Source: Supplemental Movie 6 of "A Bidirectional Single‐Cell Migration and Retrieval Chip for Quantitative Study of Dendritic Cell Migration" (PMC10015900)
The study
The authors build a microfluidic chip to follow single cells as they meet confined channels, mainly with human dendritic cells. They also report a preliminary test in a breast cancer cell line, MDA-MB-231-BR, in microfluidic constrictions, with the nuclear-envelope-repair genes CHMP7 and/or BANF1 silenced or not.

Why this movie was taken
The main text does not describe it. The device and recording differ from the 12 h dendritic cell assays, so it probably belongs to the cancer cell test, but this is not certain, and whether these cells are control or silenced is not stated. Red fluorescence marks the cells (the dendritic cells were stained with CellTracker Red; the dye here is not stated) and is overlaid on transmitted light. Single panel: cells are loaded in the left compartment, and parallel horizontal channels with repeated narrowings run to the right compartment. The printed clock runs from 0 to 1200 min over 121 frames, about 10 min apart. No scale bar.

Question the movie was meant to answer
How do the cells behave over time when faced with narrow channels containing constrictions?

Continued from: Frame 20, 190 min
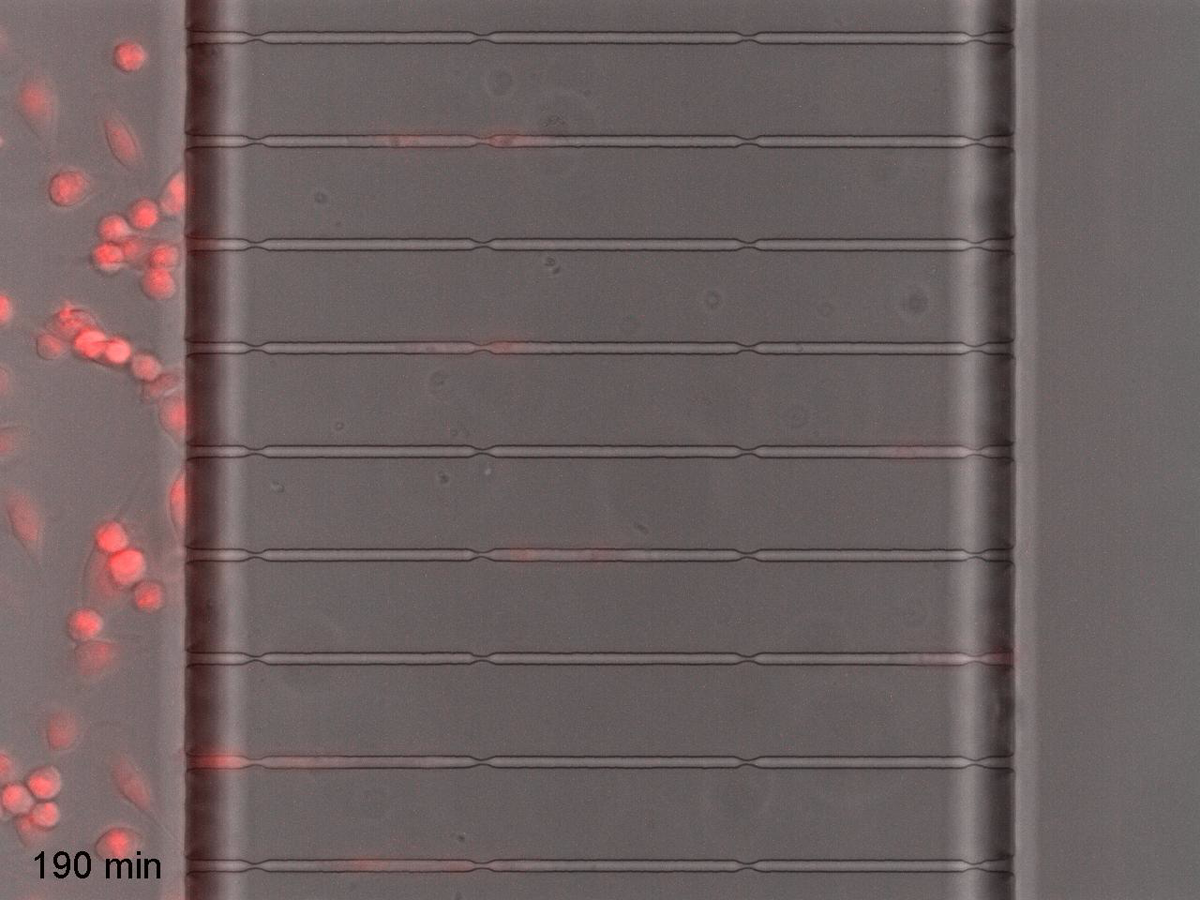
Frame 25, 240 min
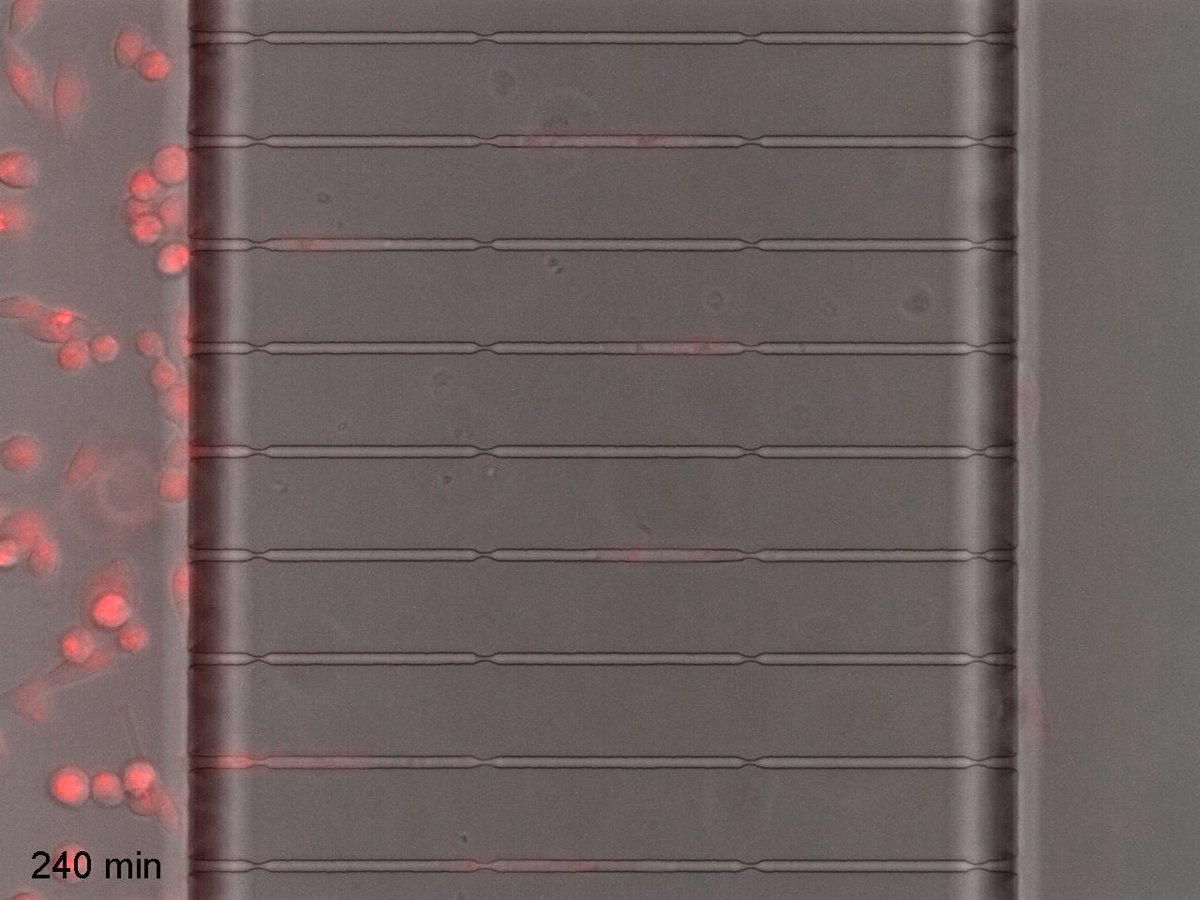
Two cells have now completed the crossing. The lead cell cleared the fourth neck and emerged by 210 min. The wall-hugging cell went from approaching that neck to lying outside by 220 min, so the last squeeze barely delayed it. Both now lie elongated along the far wall and have shifted little since, probably because they re-adhered once unconfined. They remain cohesive after four squeezes, though nuclear rupture and repair could have gone unseen.

A new entrant carried its whole body through its first neck between about 200 and 240 min. By contrast, the cell with the long process has barely moved its bright body, still held at its first neck; a resisting nucleus or weak rear contraction could explain this.

The second cell and a faster later entrant have both reached their third necks. The two-lobed cell passed the second neck with its lobe spacing unchanged, strengthening the one-cell reading without excluding two attached cells. New signal in the mouth the wall-hugging cell used suggests another cell is entering it.

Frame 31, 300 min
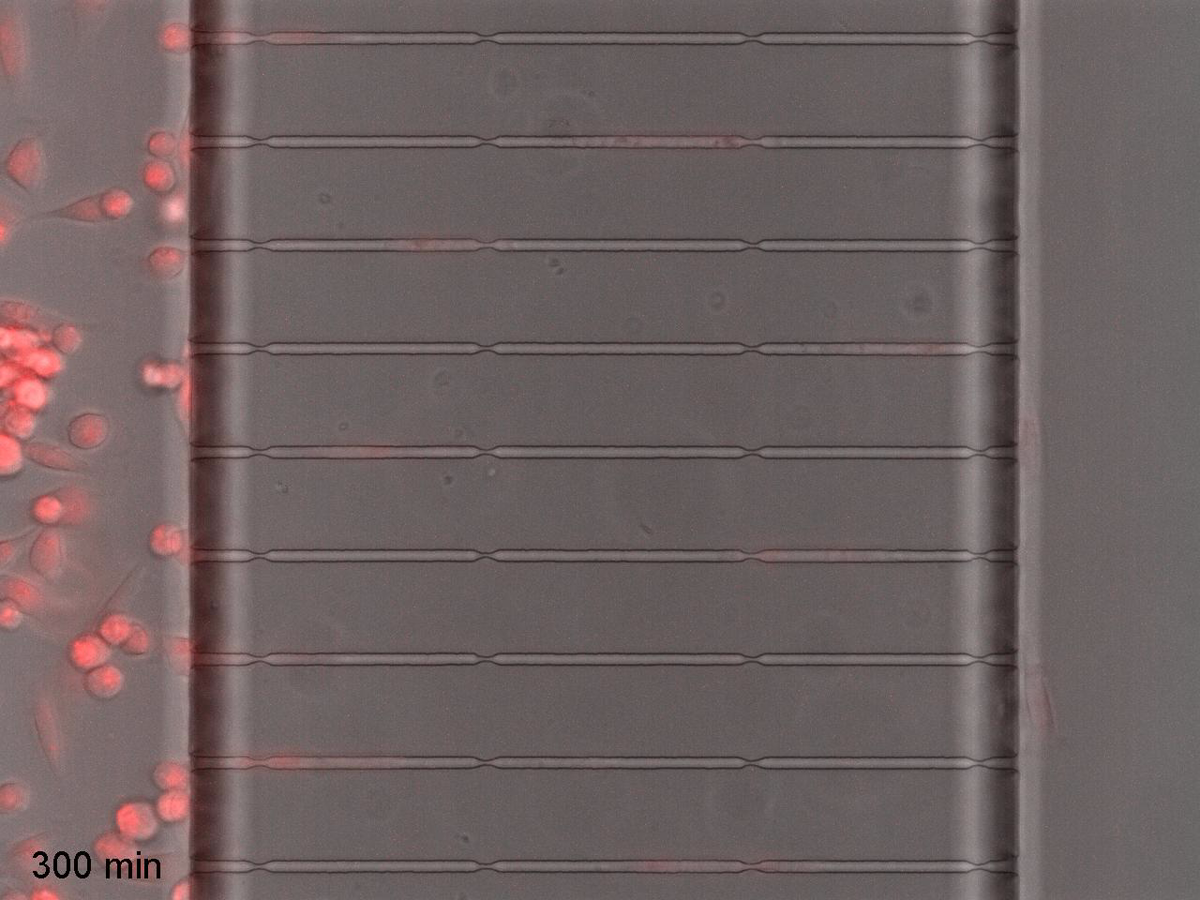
The cell with the long process has at last worked most of its bright body past the first neck, so its long hold was another temporary stall. The slow release fits a nucleus gradually deforming under rear contraction, though its position is unlabelled. By contrast, the newcomer in the wall-hugging cell's channel went from the mouth to fully beyond the same kind of neck in about an hour.

Further along, the faster later entrant crossed its third neck by about 270 min and now nears the fourth, while the second cell, still the slower, took until 300 min to bring its bulk through. The two-lobed cell forms one continuous stretch of dye up to its third neck, which further favours a single cell.

In the topmost channel, cytoplasm reaches past the first neck while a round body waits outside, and new processes have entered the lead cell's old channel, so recruitment continues. A bright clump appeared in the loading compartment within 10 min, too abruptly for crawling, so it probably drifted in. Neither exited cell has left the far wall.

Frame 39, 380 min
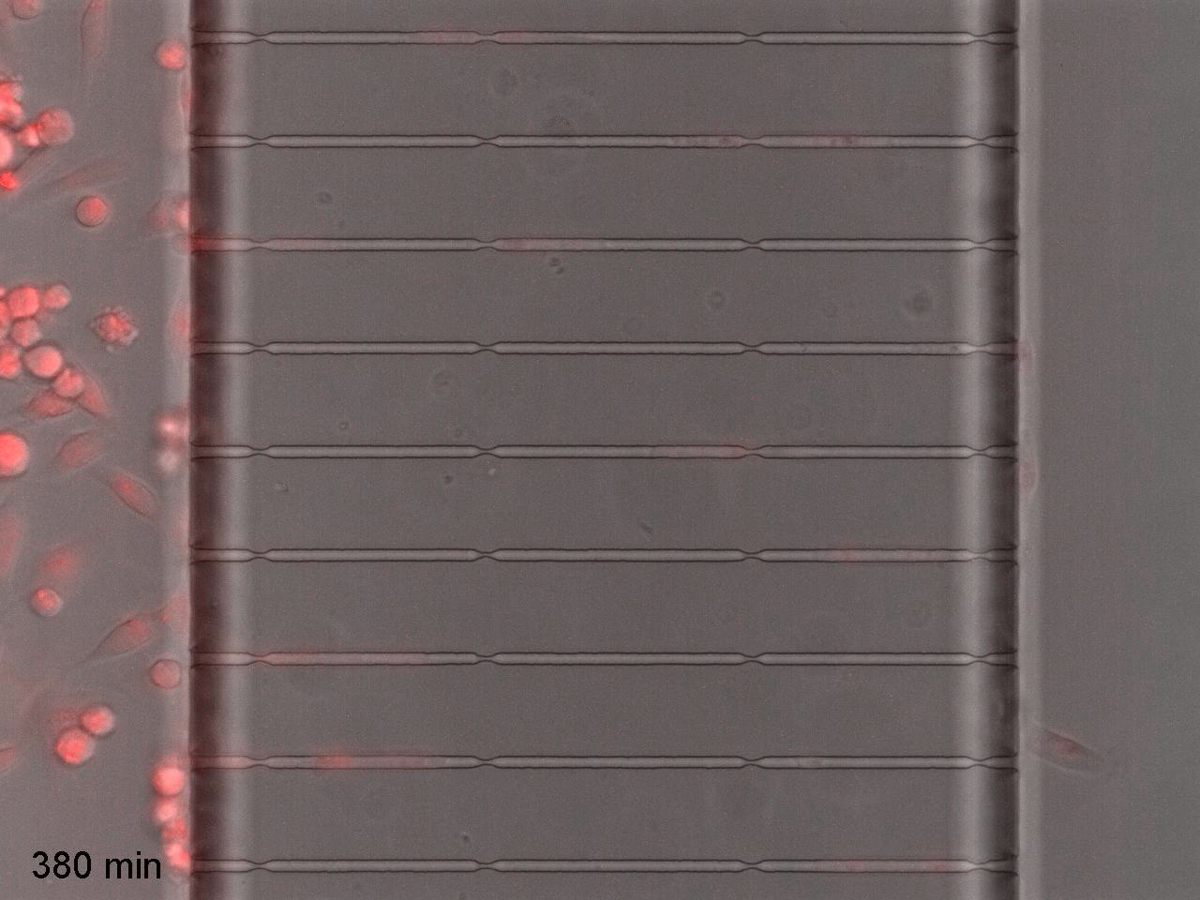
Passage through the necks has become routine for fast cells, while slow ones lag even between necks. The newcomer in the wall-hugging cell's channel passed its second neck by about 350 min and now straddles its third. By contrast, the long-process cell and the second cell crept only partway along straight segments, and the second cell has hardly moved since about 350 min although its rear is clear of the third neck. Nuclear resistance alone therefore cannot explain their pace; weaker contractility or traction probably contributes.

The two-lobed cell still straddles its third neck after 80 min. The faster later entrant has apparently emerged, since its channel has nearly emptied and new signal lies beside its exit. Probably the lead cell has now extended away from the far wall, showing that it remains motile after four squeezes.

In the topmost channel, a whole cell reached the second neck while a round body stayed outside, so that body is a separate cell. More followers are entering occupied channels. One loaded cell went from smooth to blebbed within 10 min, which could be cortical contraction or early apoptosis.

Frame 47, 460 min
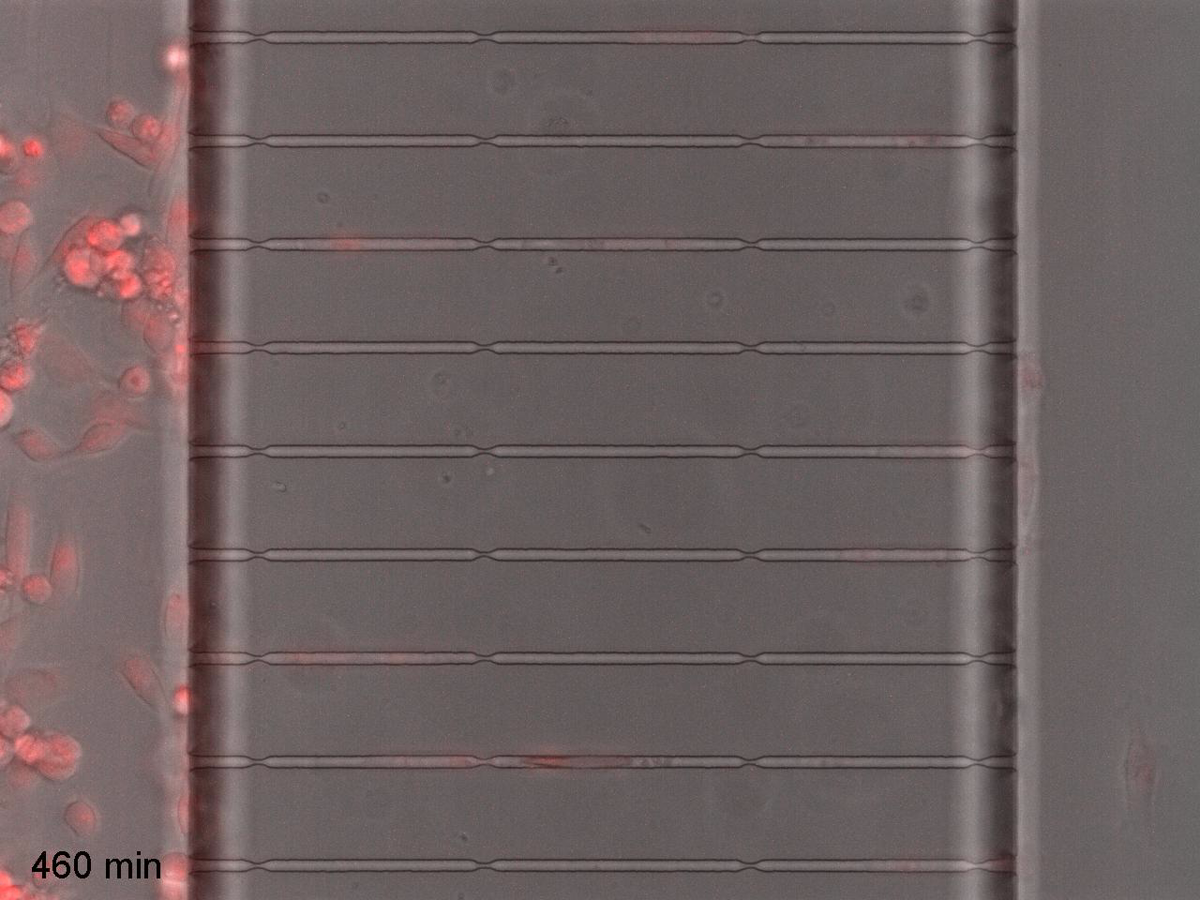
Having crossed, the probable lead cell keeps migrating: it leaves the exit wall between 430 and 450 min and now lies well into the far compartment, so four squeezes have not abolished its motility.

Inside, the cells still move in bursts. The long-process cell, which had crept for over two hours, carried its bright body through its second neck between about 430 and 450 min. It sped up as a follower in the same channel closed up behind it; contact may have pushed or stimulated it, though this could be coincidence. Another follower held its bright bulk before the first neck for about 40 min, then passed it between 420 and 450 min, while its front already reached beyond. The two-lobed cell has cleared its third neck, and a further cell is entering its fourth.

Others stall without a neck to hold their bulk. The second cell has stayed between its third and fourth necks for about 100 min, and an entrant in the lead cell's old channel barely advances along a straight segment, again pointing to weak traction or contractility.

The loaded cell that blebbed at 380 min stays blebbed for 80 min, with fragments now nearby, making apoptosis likelier than transient cortical contraction. A neighbouring, emptied channel is drawing a new entrant.

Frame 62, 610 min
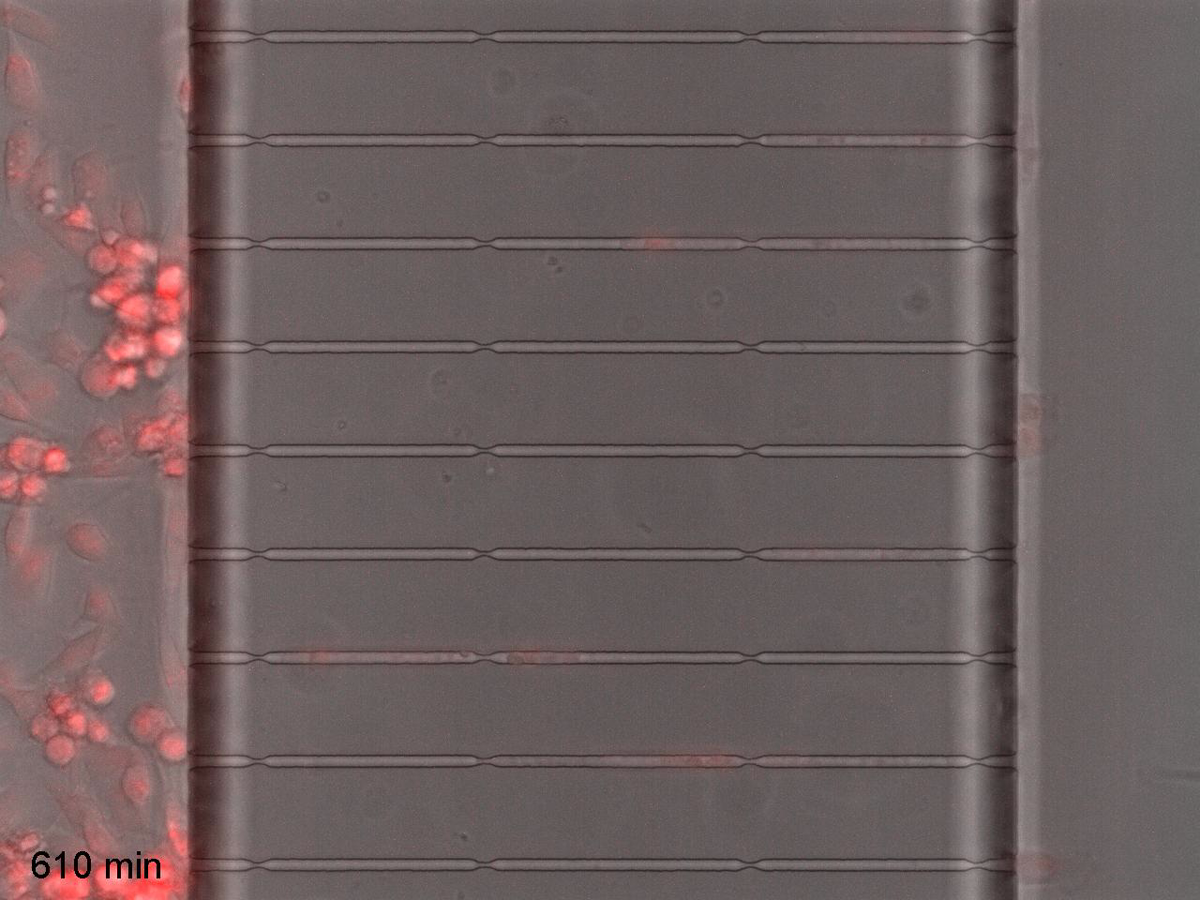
The last straight segment, before the fourth neck, has become the slow stage for several cells. The second cell not only failed to advance but slid back about two cell diameters between 460 and 490 min, then stayed. The two-lobed cell has hardly moved there since about 480 min, and the topmost cell slowed sharply on entering it. Each had moved at a similar pace through and between the earlier necks, so a front that cannot pull through the last neck, lost traction or fatigue are all possible. Two other cells near their fourth necks have apparently emerged, since their channels cleared and new bodies sit by the exits. The probable lead cell crawled onward as a long spindle and has left the field by about 560 min; a thin process soon reappears at the edge there.

One follower slowed approaching its second neck, passed it around 540 min, then moved about twice as fast. That pattern fits a deformable bulk, perhaps the nucleus, braking the cell until it slips through. In the lead cell's old channel, the slow entrant crossed its second neck between about 560 and 600 min, and a newcomer cleared the first neck behind it. In the neighbouring channel, the long-process cell's bright cytoplasm has stayed at the third neck since about 560 min, and its follower has caught up with it.

The entrant I noted at 460 min has left no signal, so it probably retracted. Beside the entrances, rounded cells have gathered into a larger cluster without entering; weak substrate adhesion or declining health could explain this.

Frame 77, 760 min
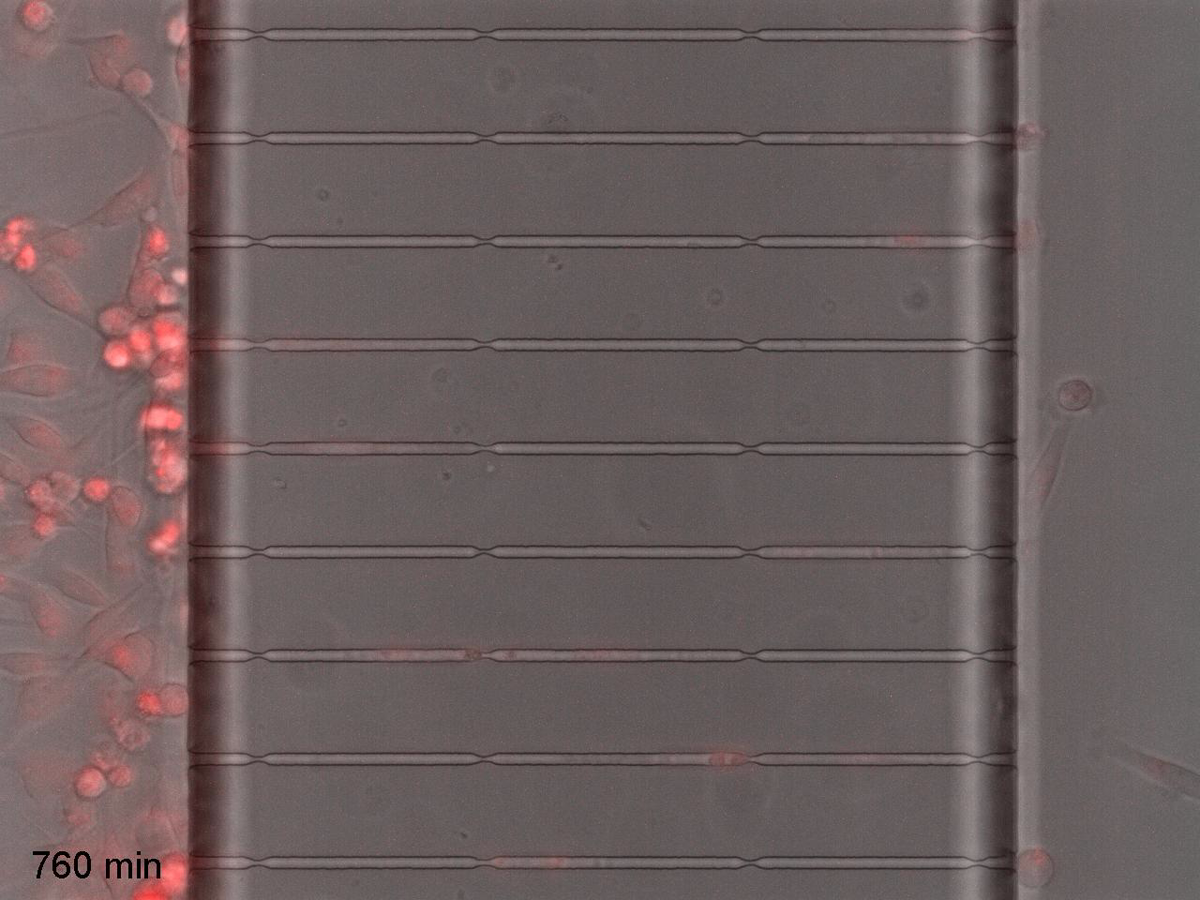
Cells are being recruited again, and passage times now span a wide range. A newcomer in the lowest channel went from the mouth at about 640 min to beyond its second neck by 760 min. By contrast, the long-process cell's channel still holds a compact, bright bulk before the third neck, some 200 min after it arrived, though faint cytoplasm lies beyond. The bulk could be the long-process cell or the follower that caught up with it. A trapped nucleus could explain the hold, as could poor traction. Another cell, slow at the same kind of neck, slipped through around 660–680 min and is nearing the fourth. The two-lobed cell has at last begun to emerge after nearly five hours in the last segment, whereas the second cell is still stranded in it.

Beside the rounded cluster, two channels have gained cytoplasm past their first necks, so its neighbourhood is not wholly inactive, as I implied.

Two exited cells round up, one isolated cell at about 660 min and one at the lowest exit, fully round by about 740 min. This could be mitosis or weakened adhesion after squeezing; no division is visible yet. A spindle cell has crawled in from the far edge where a process had lingered since the lead cell left, so it is probably the lead cell returning.

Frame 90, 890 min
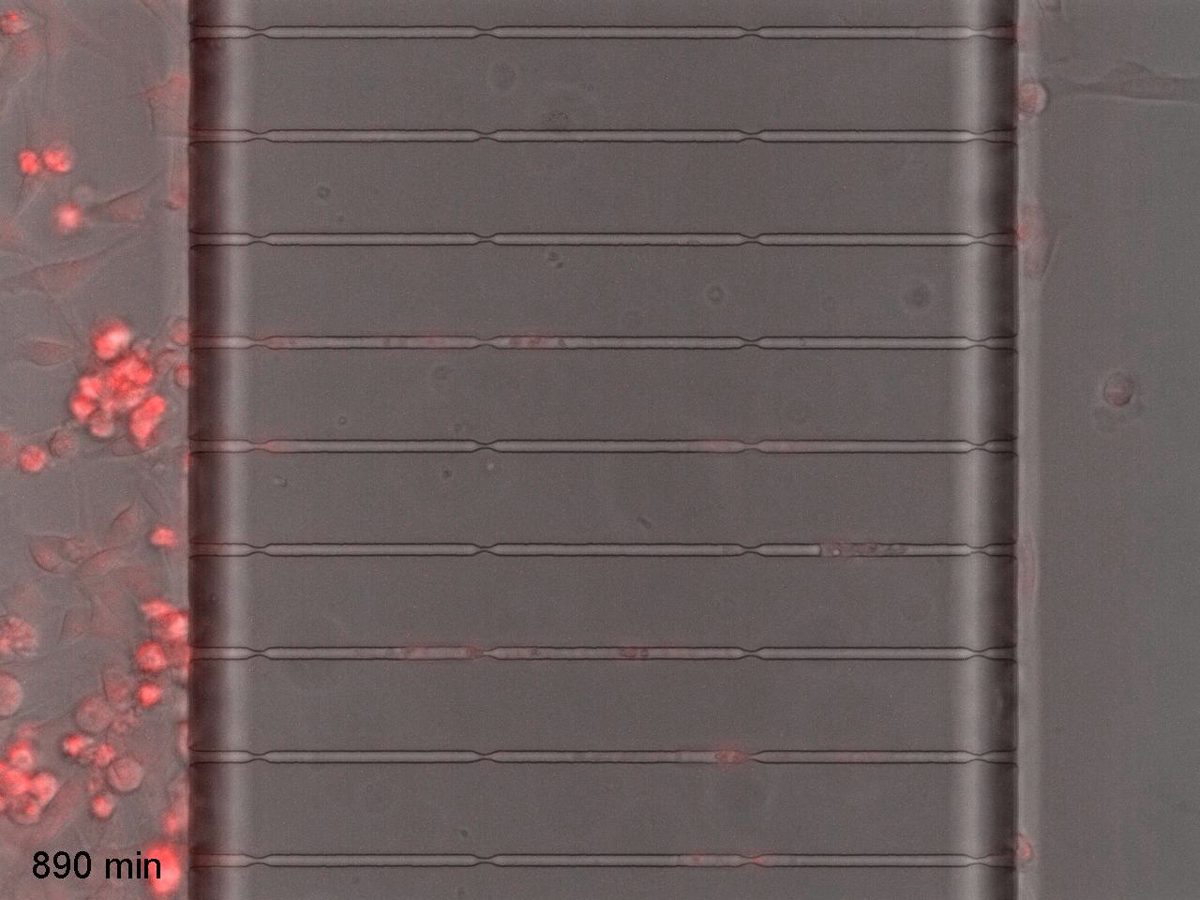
Two exited cells have divided, so crossing four constrictions does not abolish proliferation. At the lowest exit, the cell that had been round since about 740 min became two equal, smaller bodies between 810 and 820 min, which then blebbed and began to spread. The two-lobed cell rounded into one large sphere on leaving its channel and split into two between 820 and 830 min. Its earlier length therefore belonged to one cell, perhaps already nearing mitosis.

Beside the rounded cluster, one cell passed its second neck around 820 min and has brought its front through the third by 890 min, with a follower crossing the first neck behind it. The lowest-channel newcomer straddles its third neck. The bulk in the long-process cell's channel remains before the same kind of neck, about 330 min after arriving; a nucleus it cannot deform, weak contractility or declining health could explain this. The second cell, still between its third and fourth necks, drew into a compact, granular body at about 840 min; blebbing, decline or mitotic rounding inside the channel are all possible.

The isolated exited cell, round for over 200 min without dividing, makes ordinary mitosis unlikely there, so poor adhesion or health is likelier. A separate spindle cell has crawled in from the upper far edge. Beside the entrances, the cluster has tightened and left the wall, perhaps because cell-cell attachments outcompete weak substrate adhesion.

